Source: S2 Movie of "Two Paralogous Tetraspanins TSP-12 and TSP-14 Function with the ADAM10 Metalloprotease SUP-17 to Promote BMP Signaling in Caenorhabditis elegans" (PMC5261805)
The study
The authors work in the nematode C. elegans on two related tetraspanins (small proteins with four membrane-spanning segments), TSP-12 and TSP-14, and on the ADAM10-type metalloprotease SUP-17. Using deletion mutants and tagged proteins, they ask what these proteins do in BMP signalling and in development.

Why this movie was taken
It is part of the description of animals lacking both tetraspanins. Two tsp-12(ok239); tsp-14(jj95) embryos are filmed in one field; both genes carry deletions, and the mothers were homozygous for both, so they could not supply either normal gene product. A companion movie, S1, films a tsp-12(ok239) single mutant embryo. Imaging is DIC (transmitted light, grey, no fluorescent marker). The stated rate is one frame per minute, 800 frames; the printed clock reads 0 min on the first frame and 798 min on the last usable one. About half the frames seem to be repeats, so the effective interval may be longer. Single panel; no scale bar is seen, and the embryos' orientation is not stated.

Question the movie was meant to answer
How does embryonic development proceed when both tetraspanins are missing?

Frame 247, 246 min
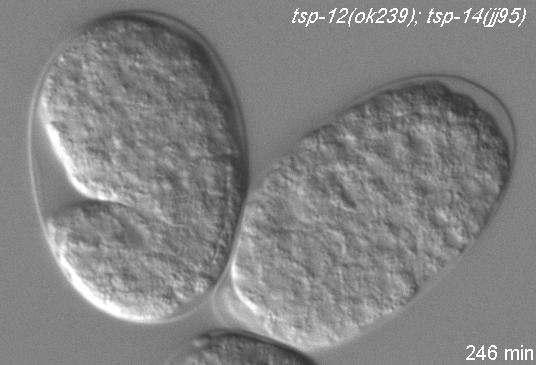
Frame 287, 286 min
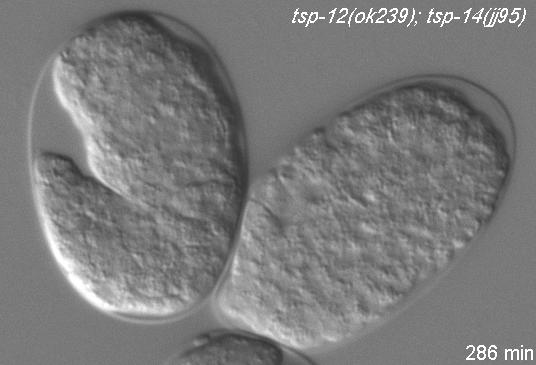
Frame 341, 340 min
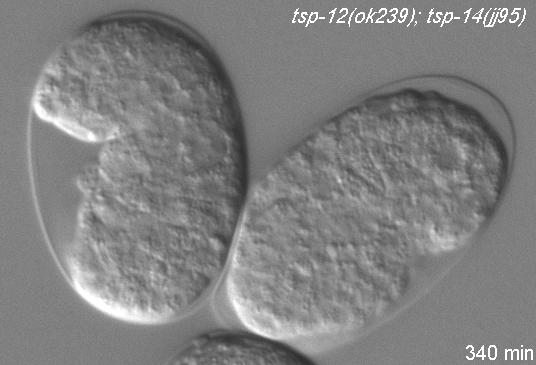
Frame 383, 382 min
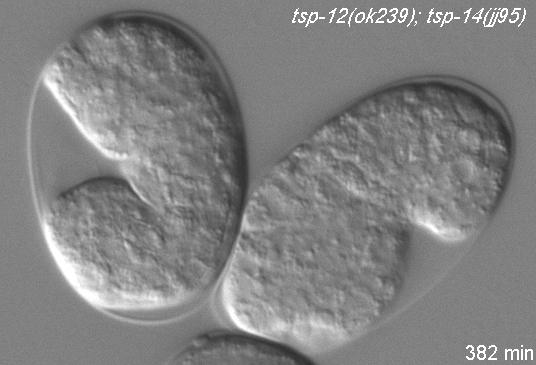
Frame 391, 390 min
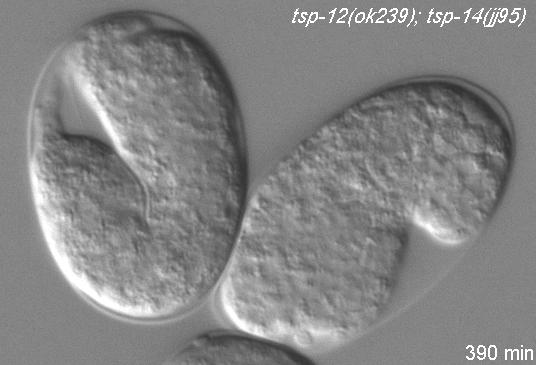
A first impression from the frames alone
Two siblings start moving on the same internal schedule, although both are too short. Seen: the older embryo starts abrupt frame-to-frame shifts at about 256-262 min and the younger at about 404-408 min. Each is near 1.5-fold and roughly 10-35 min past its comma shape. The two embryos are about 140-150 min apart at both milestones, so the defect repeats closely within one field. Known: wild-type muscle activity starts after about 1.7- to 1.8-fold. The companion tsp-12 single mutant is nearly two-fold when it starts jumping. Inference: the muscle timer runs almost on time while epidermal squeezing lags, so the first defect probably precedes the muscle-dependent phase. Loss of TSP-12 and TSP-14 would then weaken epidermal fate, actomyosin or junctions before muscle tension matters.

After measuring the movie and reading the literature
Short mutant embryos still start twitching
In one film, two of two worm embryos lacking both tetraspanins look shorter than a single control when they begin to twitch, but whether their skin was already lengthening too slowly, and whether both twitch on time, cannot be told.

The test that the main claim most needed went partly against it. If the skin lags before muscle starts, both double mutants should extend more slowly before they move. Only 1 of 2 does: 0.027 shell lengths per 10 min in the younger and 0.041 in the older, against 0.047 in the tsp-12 single mutant. There is no wild type, three-dimensional length, or junction or muscle marker, and the older embryo cannot be dated.

What is seen is narrower. In 2 of 2 double mutants abrupt movement begins, at 256 and 404-408 min; in the single mutant at 384 min. Shape change before this is one-way; afterwards frames return to earlier poses in 62-67% of tests. That is how twitching behaves, although muscle was not imaged.

In 2 of 2, the projected body is shorter at that moment than in the one control: about 1.2 and 1.1 eggshell lengths against 1.5. The older embryo's error range just touches the control's, and the points were placed by hand without blinding. The first reader's values, 1.5-fold for the doubles and nearly two-fold for the control, are both too high. After onset both doubles extend more slowly (0.035 and 0.050 against 0.121).

On timing, 1 of 1 datable double mutant moves 380-384 min after AB division, against 364 in the control. 'The same internal schedule' is not established for the pair. Their gap is 152 min at movement but about 100-110 at the first ventral dent, and dent-to-movement takes 34-40 min in the older against 76-88 in the younger. Viewing angle may explain this, or the older embryo may start early for its shape.

The likeliest reading is the paper's: ventral enclosure fails, as stated in the text and shown in Fig 1Q'-R', while muscle develops and begins to work. The head-end mass in the older embryo fits. Enclosure normally precedes elongation, so a short body at first twitch would be expected. Whether epidermal fate, actomyosin or junctions is weakened is untested.

The nearest published case is plc-1: most arrested embryos, largely with failed enclosure, twitch vigorously. Slow pha-1 embryos twitch weakly, and short pak-1; noah embryos still contract. What remains new is the gene pair and rough onset times for two embryos. Timed lateral views of many single, double and wild-type embryos with a junction marker would decide whether elongation lags first.

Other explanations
1. Projection and hand tracing make the doubles look short. For: landmarks give conflicting sibling gaps; tracing was not blind; ranges just overlap; the older embryo rolls later. Against: 2 of 2 are short in different views. 0.3.
2. The older embryo's movement starts early relative to its shape, with normal elongation rate. For: dent-to-movement 34-40 min versus 66-78; pre-movement rate 0.041 versus 0.047. Against: its dent may be hidden by view angle; no age anchor. 0.2.
3. A primary elongation defect with normal enclosure. For: slower tail before movement in 1 of 2, after movement in 2 of 2. Against: paper reports enclosure defects; DIC cannot separate them. 0.15.
4. General developmental slowing. Against: the younger double is within minutes of the single at AB division, and interior texture matches at +8 min. 0.1 for the younger; untested for the older.
5. Passive rupture or recoil, not muscle. Against: back-and-forth motion persists for hundreds of minutes. 0.05.
6. Camera or focus jump. Small background jumps near 360 and 412 min, but siblings' onsets differ by 152 min. Below 0.03.

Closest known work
Nearest: PMC2274882 (opened at passages): plc-1 embryos, mostly failing ventral enclosure, 'most of the arrested embryos twitched vigorously', with anterior rupture. Same: muscle works in embryos with failed skin closure. Left as new here: only the gene pair and a rough onset time in two embryos.
PMC5261805 (source, opened): same movie; enclosure failure and lethality; no timing found.
PMC8551626 (opened at passages): pha-1 embryos elongate slowly (lima bean to 1.5-fold 61 to 92 min), some fail enclosure, and twitch more weakly. States that wild type twitches beyond 1.7-fold; the single mutant here moves at about 1.5-fold by hand tracing.
PMC5769628 (opened at passages): pak-1; noah-1/2 embryos with severe elongation defect still contract and roll.
PMC6514414 (opened at passages): slow elongation curves in let-502 combinations.
PMC6027879 (opened at passages): let-502 loss arrests at 1.2-fold; early elongation epidermal, late muscular.
PMC8133775 (opened at passages): enclosure complete about 350 min after first cleavage, before elongation.
PMC8827444 (opened at passages): repeats 100% lethality of the double; passages found give no embryo morphology.
PMC13015541 (opened): no matching passage.

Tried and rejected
Raw frame difference for onset: sensitive to stage shifts, replaced by registered decorrelation. First ventral dent as age anchor: angle-dependent and contradicts the shared schedule; reported, not relied on. Age of the older embryo from interior texture: passed on the known pair (8 min found, 4 true) but failed for the older embryo (92-228 min). Focus or stage jump: rejected, since siblings' onsets differ by 152 min. My first draft said elongation lags before movement in both; the rate test does not support this in the older embryo and the claim was withdrawn. Searches returned no paper timing muscle onset in these mutants.

